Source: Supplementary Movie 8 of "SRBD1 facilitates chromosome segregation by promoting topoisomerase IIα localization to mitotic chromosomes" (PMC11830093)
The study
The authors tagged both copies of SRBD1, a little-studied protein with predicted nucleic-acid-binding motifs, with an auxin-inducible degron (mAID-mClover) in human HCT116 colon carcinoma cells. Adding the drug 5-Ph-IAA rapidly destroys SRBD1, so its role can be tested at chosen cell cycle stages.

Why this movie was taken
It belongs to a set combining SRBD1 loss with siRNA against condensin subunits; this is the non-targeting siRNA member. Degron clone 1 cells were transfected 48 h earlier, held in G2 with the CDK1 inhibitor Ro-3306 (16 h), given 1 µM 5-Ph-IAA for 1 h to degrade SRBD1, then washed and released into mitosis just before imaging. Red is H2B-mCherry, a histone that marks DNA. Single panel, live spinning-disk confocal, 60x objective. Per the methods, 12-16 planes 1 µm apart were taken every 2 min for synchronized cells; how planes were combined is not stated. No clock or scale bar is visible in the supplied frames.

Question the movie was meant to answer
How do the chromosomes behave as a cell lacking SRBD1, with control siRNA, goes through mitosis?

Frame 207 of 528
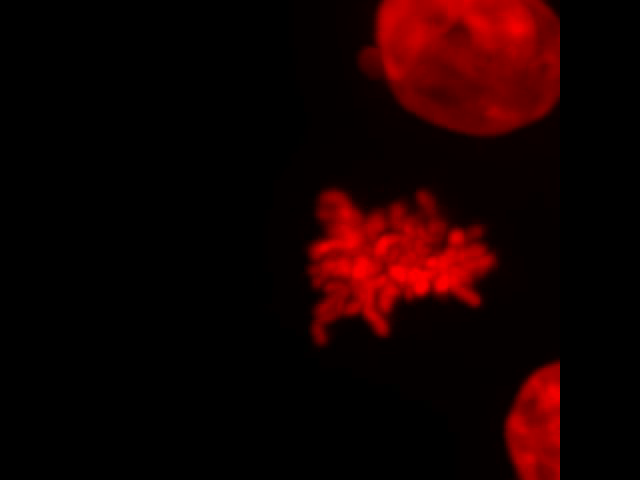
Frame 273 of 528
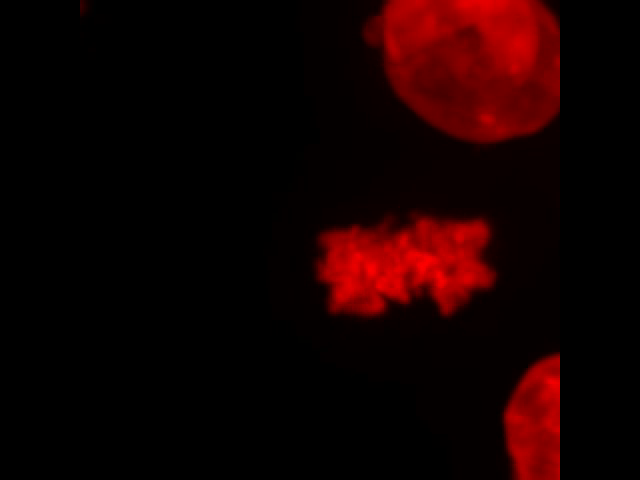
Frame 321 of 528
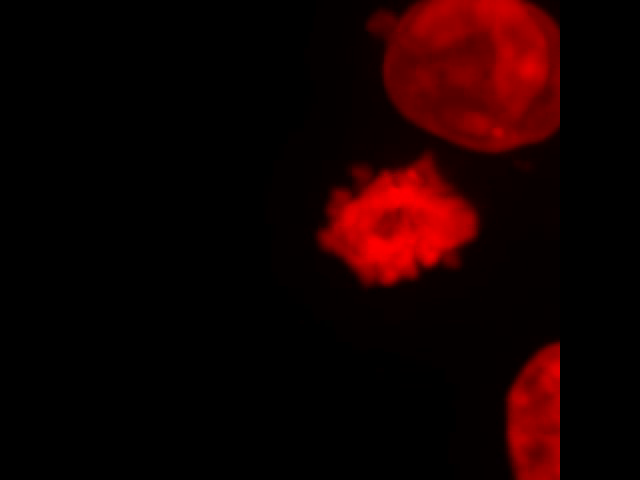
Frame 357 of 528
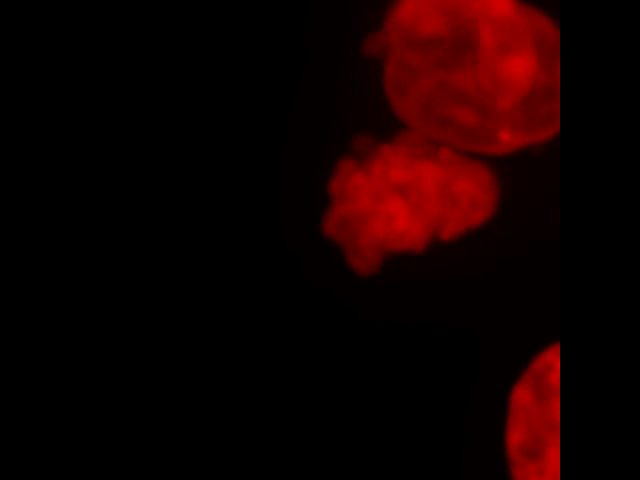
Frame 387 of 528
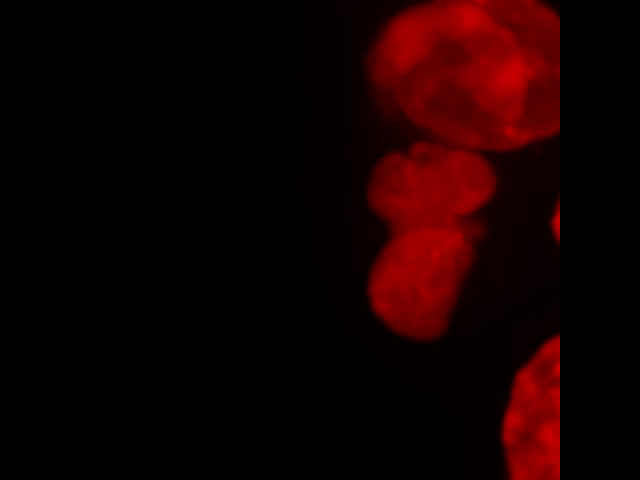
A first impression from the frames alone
Plate opens along the presumed spindle axis, stalls, then draws back into a small ring. Frames: the bar at 273 widens by 284 and strands cross a central hole. It then closes in by 299-329 to a smaller ring without two sets forming. Inference: pulling began, but sister links resisted it and the stretched chromatin recoiled when force fell or arms shortened. The opening followed by retreat is more informative than a simple absence of anaphase, because it suggests spindle force was applied and resisted. Entangled DNA is the likeliest link given the SRBD1 context, but uncleaved cohesin or an end-on view of two stacked sets is possible.

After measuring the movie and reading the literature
Chromosomes start to part, then collapse together
Without SRBD1, the lined-up chromosomes begin to be pulled apart for a few minutes, stall, and bunch back into a compact mass; the paper already describes this as anaphase failure.

The cause cannot be tested in this movie: it shows DNA only, with no centromere, spindle or cohesin marker and no z-stack. What can be seen is that separation begins, stalls and collapses. The paper already reports and explains this, and the first reader's 'drew back' fits the inner lobes better than the outer edges.

Each time point is repeated about six times in the file, so frames 273-329 hold about ten images over 18 minutes. Along an axis perpendicular to the plate, chromatin widened from 70 to 93 px in three time points and split into two lobes 74 px apart. Total signal varied by about 13% and few pixels were saturated, so this is mainly a change of shape.

The one control opened, Movie 7, starts the same way: a ring crossed by strands along the spindle, which then clears to two sets about 116 px apart. An opened ring is the ordinary first step of anaphase here. The abnormality is that it stops.

The lobes then close from 74 to 42 px, in all nine settings of threshold and axis tried. The outer edges retreat little (93 to 88 px, keeping 57-82% of the gain by setting). The ring looks smaller mostly because the plate shortens by 19% across its length. The control shortens by 21-23%; Movies 3, 4 and 9 by about 27-30%, so normal compaction may not be the whole story.

Lobes open then close in four of four depleted H2B-only cells. Outer width is mostly held in three; in Movie 9, which also has CAP-H siRNA, it goes back (111 to 90 px). Movie 6, which carries tubulin, goes against a general opening: its chromatin never widened measurably. Its spindle shortened from about 166 to 106 px, where a normal one lengthens.

An end-on view is unlikely, since the mass never becomes as deep as it is wide, the control resolves in-plane and two joined lobes later form in-plane. Links of DNA rather than cohesin are favoured by the paper's evidence: reduced topo IIα and rescue by delay or condensin II loss.

The paper says chromatids are 'visibly (and very briefly) pulled toward opposite poles', that the attempt is 'quickly aborted' and the masses 'collapsed together'. Fig. 7a shows the sequence under this movie's condition, Supplementary Fig. 4 shows it in clone 2, and the review reply describes brief, modest separation. Only a time course is left to add.

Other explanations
1. End-on view, or two complete sets stacked in depth: about 0.05. No z-stack, so not directly tested and some tilt remains possible. Against: spindle-axis extent never passes 93-97 px while the width is 116-154 px at any setting; strands run along the presumed axis; the control opens the same way and then separates in-plane; two joined lobes form in-plane later (supplied frames 387-403).

2. Uncleaved cohesin or a separase fault: about 0.08. H2B alone cannot tell. Against: visible pulling, later decondensation, and rescue tied to topo IIα return. No cohesin assay was found in the passages read.

3. Primary anaphase spindle fault, poles pulled together: about 0.15 as a contributor. For: Movie 6. The authors do not exclude it.

4. Imaging artefact: under 0.02. Repeated frames are sixfold playback; result stable to threshold and axis.

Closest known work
PMC11830093 (opened): same cells, same event, same explanation. Left as new: only a time course of lobe separation, outer width and plate length.

PMC2525683 (opened in part): nearest other paper opened. Topo II depletion in Drosophila S2 cells gives bridges and centromere non-disjunction, with sister pairs moving to one pole. Same cause class; here the plate opens both ways first.

PMC1762334 (opened in part): human PIASγ loss mislocalises topo II and sisters stay linked by catenanes, but cells block in metaphase rather than try anaphase.

PMC4686863 (abstract only): ICRF-193 in PICH-null chicken cells gives sister non-disjunction and aborted cytokinesis.

PMC2938479 (abstract only): budding yeast chromosomes stretch on residual cohesion, then recoil with condensin help and finish separating.

PMC13081819 (abstract only, preprint): mammalian anaphase spindle shortens when midzone bundles are pulled; a lead only.

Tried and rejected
- Free-angle ellipse axes: the angle is ill-defined once the mass is round, so a fixed axis was used. Rows from frame 334 in the main movie were dropped because the mask merges with a neighbour.
- Movie 6 as a repeat: rejected; no chromatin opening (101 to 92 px).
- My claim that depleted plates shorten as much as the control: narrowed. This cell loses 19% and the control 21-23%, but Movies 3, 4 and 9 lose about 27-30%.
- My claim of steady signal within 10%: corrected to about 13%.
- Late two-lobe axis by ellipse fit: contaminated by the neighbour; only the visible lobes are used.
- Movie 6 pole distance is bright-tubulin extent, not tracked centrosomes, and is rough after frame 184.
- 'Recoil' as a measured property: rejected; 2 min sampling and no force or centromere marker.

